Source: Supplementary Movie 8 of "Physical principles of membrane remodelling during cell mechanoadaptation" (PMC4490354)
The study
The authors change the spreading area of adherent cells (with a stretch device) or their volume (with medium osmolarity) and film how the cell membrane responds.

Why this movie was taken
It compares two stretch magnitudes. Mouse embryonic fibroblasts express the membrane marker pEYFP-mem (grey; YFP targeted to membranes). They sit on a fibronectin-coated, flexible silicone (PDMS) sheet that is stretched equally in both directions, held for about 3 min, then released. Top: one cell, 12% strain; bottom: another cell, 21% strain. For large strains the text says cells were seeded on already stretched sheets and then stretched further; the caption does not say whether this holds for both cells. Labels give the state ("stretched", "relaxed") and time, from 1 min to 6 min. White squares mark the areas enlarged in the insets. Scale bar 20 µm. Cells were re-centred and refocused after each stretch or release, and the videos are not corrected for photobleaching, so overall brightness can drop at these moments.

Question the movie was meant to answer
How does the labelled membrane look during stretch and after its release, and does this depend on strain magnitude?

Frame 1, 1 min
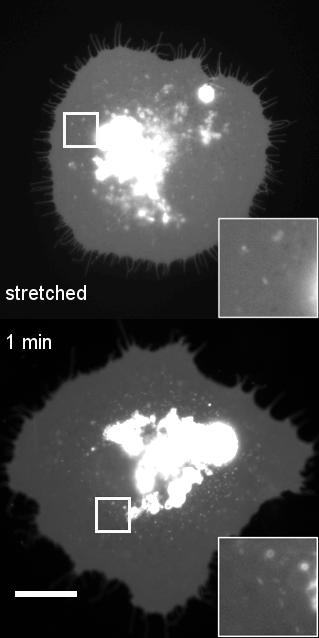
Two mouse fibroblasts are spread flat and anchored, presumably through integrins, to fibronectin on the silicone, so stretching the sheet pulls on their adhesions and enlarges the footprint their lower membrane must cover. A lipid bilayer itself tolerates only a few percent of area strain before it ruptures, so from other work a stretched cell is expected to draw on spare membrane from folds, ruffles and caveolae, or to add some by exocytosis. Release poses the opposite problem: the footprint shrinks faster than trafficking is likely to remove the surplus, and the experiment asks where that surplus goes after 12% and after 21% strain.

Both cells are now under tension and intact. Their pEYFP-mem is nearly even across the thin periphery, as expected for a largely smooth membrane, although folds too small to resolve could remain. The few spots and small rings in the insets are already there before release and are probably vesicles or endosomes. The saturated central mass is probably Golgi and endosomal membrane, where such markers also accumulate. Fine filopodia or retraction fibres fringe the 12% cell, while the 21% cell has concave edges between projecting corners, consistent with contractile tension between adhesions.

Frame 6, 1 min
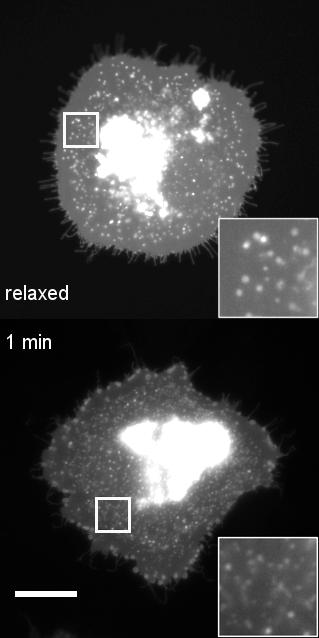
Release has taken tension off both cells, and the surplus surface they suddenly carry now appears to be stored in many small local folds. As the silicone recoils, the adherent footprint shrinks with it: the 12% cell loses about 6-7% in each direction and 12% of its area, while the 21% cell loses about 20% in each direction and at least a third of its area. In both, the formerly even pEYFP-mem sheet is studded with bright puncta, as expected where extra membrane is stacked within one resolution-limited spot.

The recoil itself is not shown, so the moment the spots form is not seen, but they already fill the periphery in the first relaxed image. That favours passive buckling over a slow wave of endocytosis, although widefield images cannot exclude endocytosis or show which way the folds point. In human fibroblasts released from 5% stretch, most such spots were buds pointing outward from the upper surface (PMC10569792). The 12% cell has distinct, well-separated spots. The 21% cell has closely packed, fainter ones, plus accumulations along its edge and curled fibres beyond it, probably slack retraction fibres. More surplus may therefore nucleate more folds, but these are different cells, and focus affects spot brightness.

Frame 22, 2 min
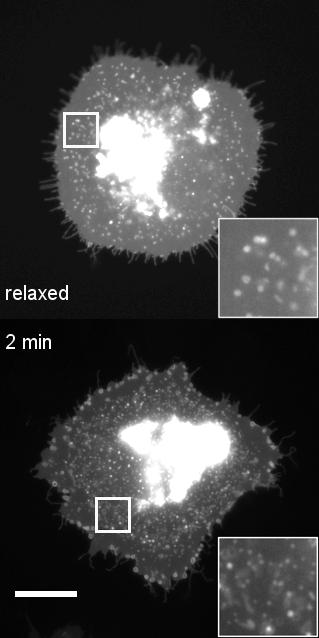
Both cells still hold most of their surplus membrane in local folds some 45 s after release, but the 12% cell has already begun to empty some. Its pEYFP-mem puncta mostly stay in place, unlike vesicles carried along microtubules and more like folds still continuous with the surface. About a quarter have lost at least half of their contrast against the surrounding sheet, and bleaching would dim spot and sheet alike, so early flattening is the likelier reading, with a small contribution from focus.

The 21% cell soon shows crowded, sharper puncta, about 11 per 100 µm² against about 8 in the 12% cell, including a few short, elongated ones that may be tubular folds. Their earlier faintness was therefore probably mostly defocus rather than less membrane per fold. Along its margin, the accumulations resolve into round beads, some hollow, suggesting membrane swellings such as small blebs or fluid-filled pockets. At one corner, a thin sheet gradually fills the space between two slack fibres and the tip advances by 1-2 µm, so the edge is already re-extending locally over what are probably still-attached retraction fibres. The larger recoil may thus have left excess that flat-sheet folds cannot hold alone, though one cell per strain cannot establish this.

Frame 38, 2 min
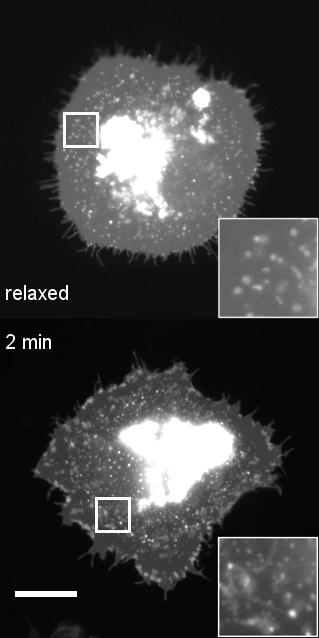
The 12% cell goes on returning stored membrane to its surface, while the 21% cell mainly rebuilds its edge. In the 12% cell, many pEYFP-mem puncta fade and shrink where they sit: over two-fifths have now lost at least half of their initial contrast, while the surrounding sheet has dimmed by only about a tenth since release. This favours folds flattening back into the surface over uniform bleaching, although small focus shifts or pinching off remain possible. The loss is uneven from punctum to punctum, unlike the appearance of all the folds at once.

The 21% cell still holds crowded puncta at almost undiminished density. Its margin changes abruptly between two neighbouring images, with sharper focus too, so the recording may skip some time there. Across that step several loose fibres shorten or straighten, some beads flatten or merge into streaks, and the thin corner sheet becomes a pointed tip advanced by a further 1 µm or so. The edge is probably being reorganised by actin. Overall footprint stays within about 1%, so this is local re-extension rather than respreading. In the enlarged area, curved strands and a ring-like patch emerge among persistent spots. These may be tubules or small dorsal ruffles, which widefield imaging cannot distinguish.

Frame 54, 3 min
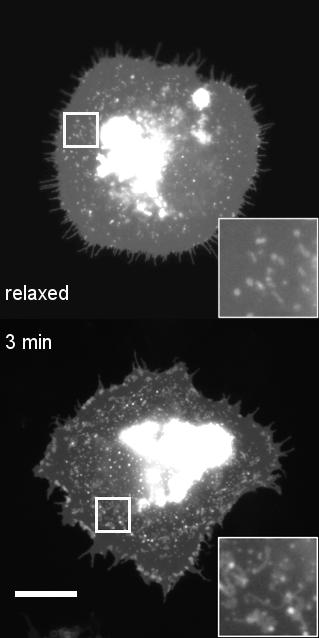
The 12% cell goes on clearing its folds faster than the 21% cell. In the 12% cell, many pEYFP-mem puncta keep weakening in place while the surrounding sheet stays nearly as bright, so bleaching alone is a poor explanation. Some round spots now look like short rods, perhaps folds opening or tilting as they empty. From other work, such resorption depends on actin and is an active process, unlike the passive buckling; this movie does not test that.

The 21% cell still has crowded puncta, and small beads still line its margin, consistent with a larger surplus that takes longer to process. In the enlarged area, the ring-like patch breaks up into short curved strands that shift among steadier spots. That favours mobile tubules, or a small ruffle coming apart, over static folds, though widefield imaging cannot show whether they are still joined to the surface. Neither cell visibly respreads, so membrane is being reorganised within an almost fixed footprint.

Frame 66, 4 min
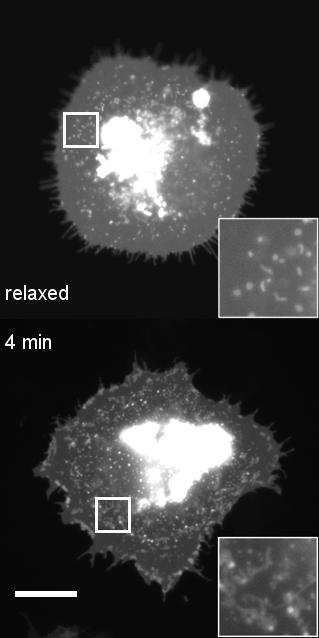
Both cells are now changing the shape of their remaining membrane stores more than emptying them, with no overall respreading. In the 12% cell, round pEYFP-mem spots hold position while neighbouring rods bend, pivot and lengthen without steadily fading. This weakens my earlier idea that rods are folds opening as they empty. They are more likely flexible tubules, either tubular endosomes or folds drawn out from the surface, and the stationary spots fit attached folds better. Clearance has therefore slowed here, or what remains is partly ordinary endosomal traffic.

The 21% cell clears only slowly: some peripheral puncta weaken, but their density falls by less than a tenth. Its marginal beads have two fates. Along one flank they fade, consistent with resorption; beside the re-extended corner they join into bright, uneven ridges parallel to the edge, as if surplus is being gathered into small ruffles while the edge draws slightly back. In the enlarged area, short strands rearrange around a few persistent bright spots, but two longer strands keep their paths throughout, so not all of these structures are transient. Overlapping tubules could still mimic branches, so a connected membrane network is not established.

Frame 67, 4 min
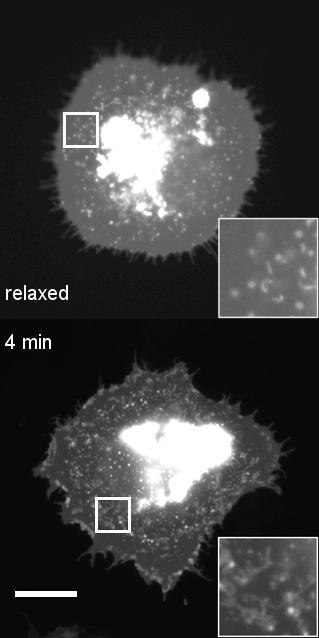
Both cells remain in a slower phase, in which the remaining membrane compartments move and change shape while the footprint stays fixed. Between these two neighbouring images the 12% cell changes far more than in a usual step, with blurred edges and a brighter background, so the recording was probably interrupted or refocused and the true interval may be longer. Rods about a micrometre long have pivoted, bent or shortened, and one pairs with a neighbouring spot to form a hook, while several round pEYFP-mem spots keep their places. This fits flexible tubules, probably endosomes moved by motors or jostled by the cytoskeleton, better than folds emptying. The hook could be fusion or simple overlap. Two isolated spots dim and blur, but edge fibres and other spots soften too, so slight defocus prevents counting this as resorption.

The 21% cell shows no such break: it keeps its puncta, and its strands barely move. Its larger load of spots persists, consistent with slower clearance after greater recoil, though it may include ordinary endosomes.

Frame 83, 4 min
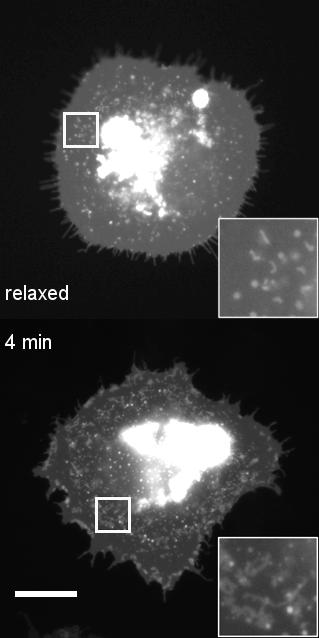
Both cells keep rearranging their remaining membrane compartments within a fixed footprint, with little sign of further net clearance. In the 12% cell, focus sharpens early in the interval, and fine spots and edge fibres across the cell become crisp together. The two isolated spots that had dimmed return, one as a short rod, so their dimming was indeed defocus, not folds flattening out.

The hook in the enlarged area reshapes into a longer chain, then separates into short rods and spots, while some round spots stay close to where they were. Contact that forms and breaks this quickly suggests flexible tubules that touch or overlap rather than lasting fusion, and fits endosomal traffic; repeated fusion and fission remains possible.

In the 21% cell, some strands near the persistent bright spots bend and change partners, and a long curved one is clear for only about 25 s. Another long strand, joining the bright spots to the far side of the enlarged area, keeps nearly the same course throughout. The pattern is therefore probably mixed: mobile tubules crossing a few long-lived ones that may lie along cytoskeletal tracks or be anchored ruffles. Its puncta remain dense, with no measurable loss beyond focus changes.

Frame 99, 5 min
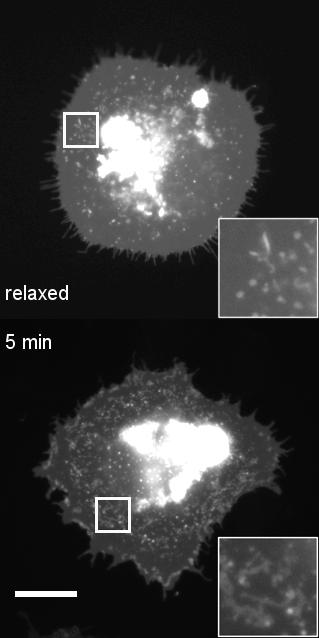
Both cells keep remodelling their remaining membrane compartments within a fixed footprint, and one compartment in the 12% cell visibly grows. There, a rod in the enlarged area brightens first, then lengthens from about 1.5 to nearly 2 µm and tapers, while its total pEYFP-mem signal roughly doubles. A tubule drawn out from a fixed amount of membrane should not brighten as it grows, so it has probably gained marker by fusing with another compartment, or has tilted into the focal plane. A small upright fold or ruffle seen edge-on would look similar. A shorter strand then approaches its lower end, making a fork with a wavy tail, but contact is not proof of fusion. Most neighbouring round spots stay in place, and the cell's overall spot number no longer falls.

In the 21% cell, short strands keep bending, while the long strand reaching the bright spots persists and gradually straightens. The brightest spot dims late, but the area also softens, so defocus could explain this. Its puncta remain dense across the periphery, falling by at most about a tenth, so much of its membrane load persists, whether leftover folds or endosomes.

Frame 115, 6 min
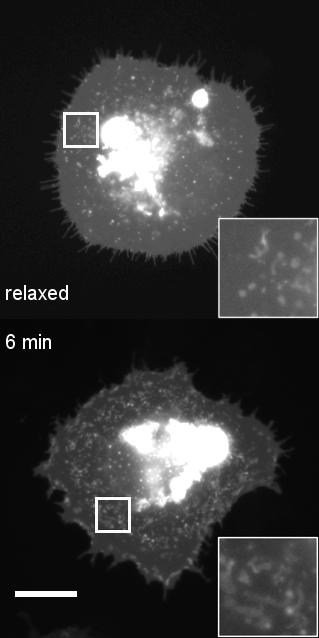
Both cells go on reshaping mobile membrane compartments within a fixed footprint, with no clear new round of resorption. In the 12% cell, the rod that had grown lengthens a little further, bends into a hook and ends as a fainter, wavy strand, while several nearby round spots hold their places. Such bending fits a flexible tubule better than a stiff upright fold. As it lengthens to about 2.4 µm its peak dims by a third but its total pEYFP-mem signal stays nearly constant, so the marker is being spread along a longer strand; neither fission nor a tilt out of focus is needed to explain this dimming.

In the 21% cell, the long strand keeps its course beside the bright spots while shorter neighbours rearrange, and another curls around the bright spots. Puncta and edge blur together late in the interval, then return together, so that brief loss was defocus, not clearance. About five minutes after release, this cell remains densely spotted, about 8 puncta per 100 µm² against 4 to 5 in the 12% cell. This fits a larger surplus clearing more slowly, but leftover folds and endosomes cannot be separated here.

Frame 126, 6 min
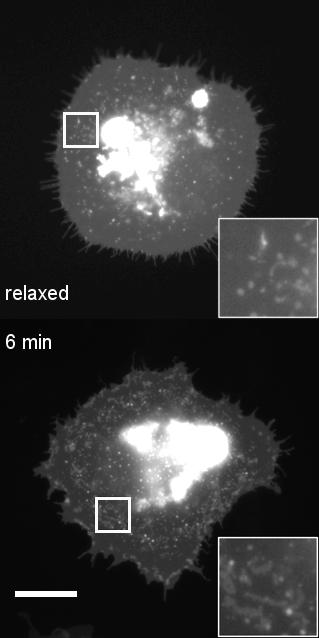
Both cells continue rearranging mobile membrane within an unchanged footprint, so the slow phase persists. In the 12% cell, the wavy strand that was once a long rod loses its lower tail and ends as a short, brighter rod of about 1.2 µm, while most nearby round spots hold their places. A tubule that retracts would concentrate its pEYFP-mem in this way, although fission of the tail or a tilt into focus would look similar. Its repeated lengthening and shortening again fits a flexible endosomal tubule better than a fold being resorbed.

In the 21% cell, the long, thin strand across the enlarged area sharpens but keeps the course it has held for minutes, much longer than its neighbours. It may be a single tubule stretched along a cytoskeletal track, several lying end to end, or a small fixed ruffle. Bright ridges still line part of its margin, though weaker than before. The glow around the perinuclear mass widens late and some puncta soften, but their density hardly changes, so a focal shift is likelier than a late burst of clearance.

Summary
Adherent fibroblasts must match their surface membrane to a footprint set by adhesions, and a lipid bilayer itself stretches only a few percent. Under stretch (one held image), both cells have nearly even pEYFP-mem across the thin periphery, with only a few spots. Release shrinks the footprint by about 12% of its area in the 12% cell and at least a third in the 21% cell. In the first relaxed image, still within clock 1 min, both peripheries are studded with puncta, most simply explained by surplus membrane buckling passively into local folds. The 21% cell also gathers membrane in beads along its margin and has slack, curled fibres.

In the 12% cell, puncta begin fading in place within the first minute and lose about half of their contrast against the sheet by 3-4 min, suggesting folds flatten back into the surface. Spot density then levels off. In human fibroblasts this step needs actin (PMC10569792), and in a companion ATP-depleted cell at 6% strain spots form but do not fade for 5 min, although its sheet bleaches by about a quarter. The 21% cell's spots decline much more slowly. One corner re-extends by 2-3 µm between slack fibres, and some marginal beads fade while others merge into ridges. Mobile rods and strands, probably tubules, keep changing shape later, although one long strand in the 21% cell holds its course for over 3 min. Neither footprint regains more than about 1% overall.

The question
The movie answers the first part clearly: the membrane looks even under stretch and punctate immediately after release at both strains, so it is release that exposes surplus membrane. It answers the strain part only partly. The 21% cell, with nearly three times the footprint loss, has about 11 puncta per 100 µm² soon after release against about 8 in the 12% cell, plus marginal beads and curled fibres. At 6 min the densities are about 8 and 4.5. This fits a larger surplus that clears more slowly. However, there is one cell per strain, and two companion cells at 6% strain clear at very different speeds, one no faster than the 12% cell, so cell-to-cell variation alone could produce such a difference. Seeding may differ, both cells show a break or refocus during recording, and ordinary endosomes blur the comparison. Folds below resolution could also exist during stretch.

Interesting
1. In the 12% cell, rods appear among the round spots by 3–4 min. One roughly doubles its signal while growing to nearly 2 µm near 5 min, then lengthens to about 2.4 µm at constant total signal, bends and shortens by 6 min. They are probably tubular endosomes, but tubules drawn from the surface or small ruffles remain possible (moderate confidence). An impermeant surface quencher, endosomal markers and nocodazole would help separate these.

2. The 21% cell's margin carries round, sometimes hollow beads just after release. On one flank they fade over about 3 min; on the other they join into bright ridges that outlast them. They could be blebs or fluid-filled pockets that take up surplus when sheet folds are not enough, with the ridges as small ruffles (low to moderate confidence). Confocal stacks with a fluid dye and an actin marker, over graded strains in many cells, would test this.

3. Some round spots in the 12% cell stay nearly fixed while others fade. Folds may be pinned by the cortex or adhesions, or some may be pinched-off or stationary endosomes (low confidence). Two-colour TIRF with paxillin or caveolin, plus repeated stretch and release, would show whether spots recur at the same sites.

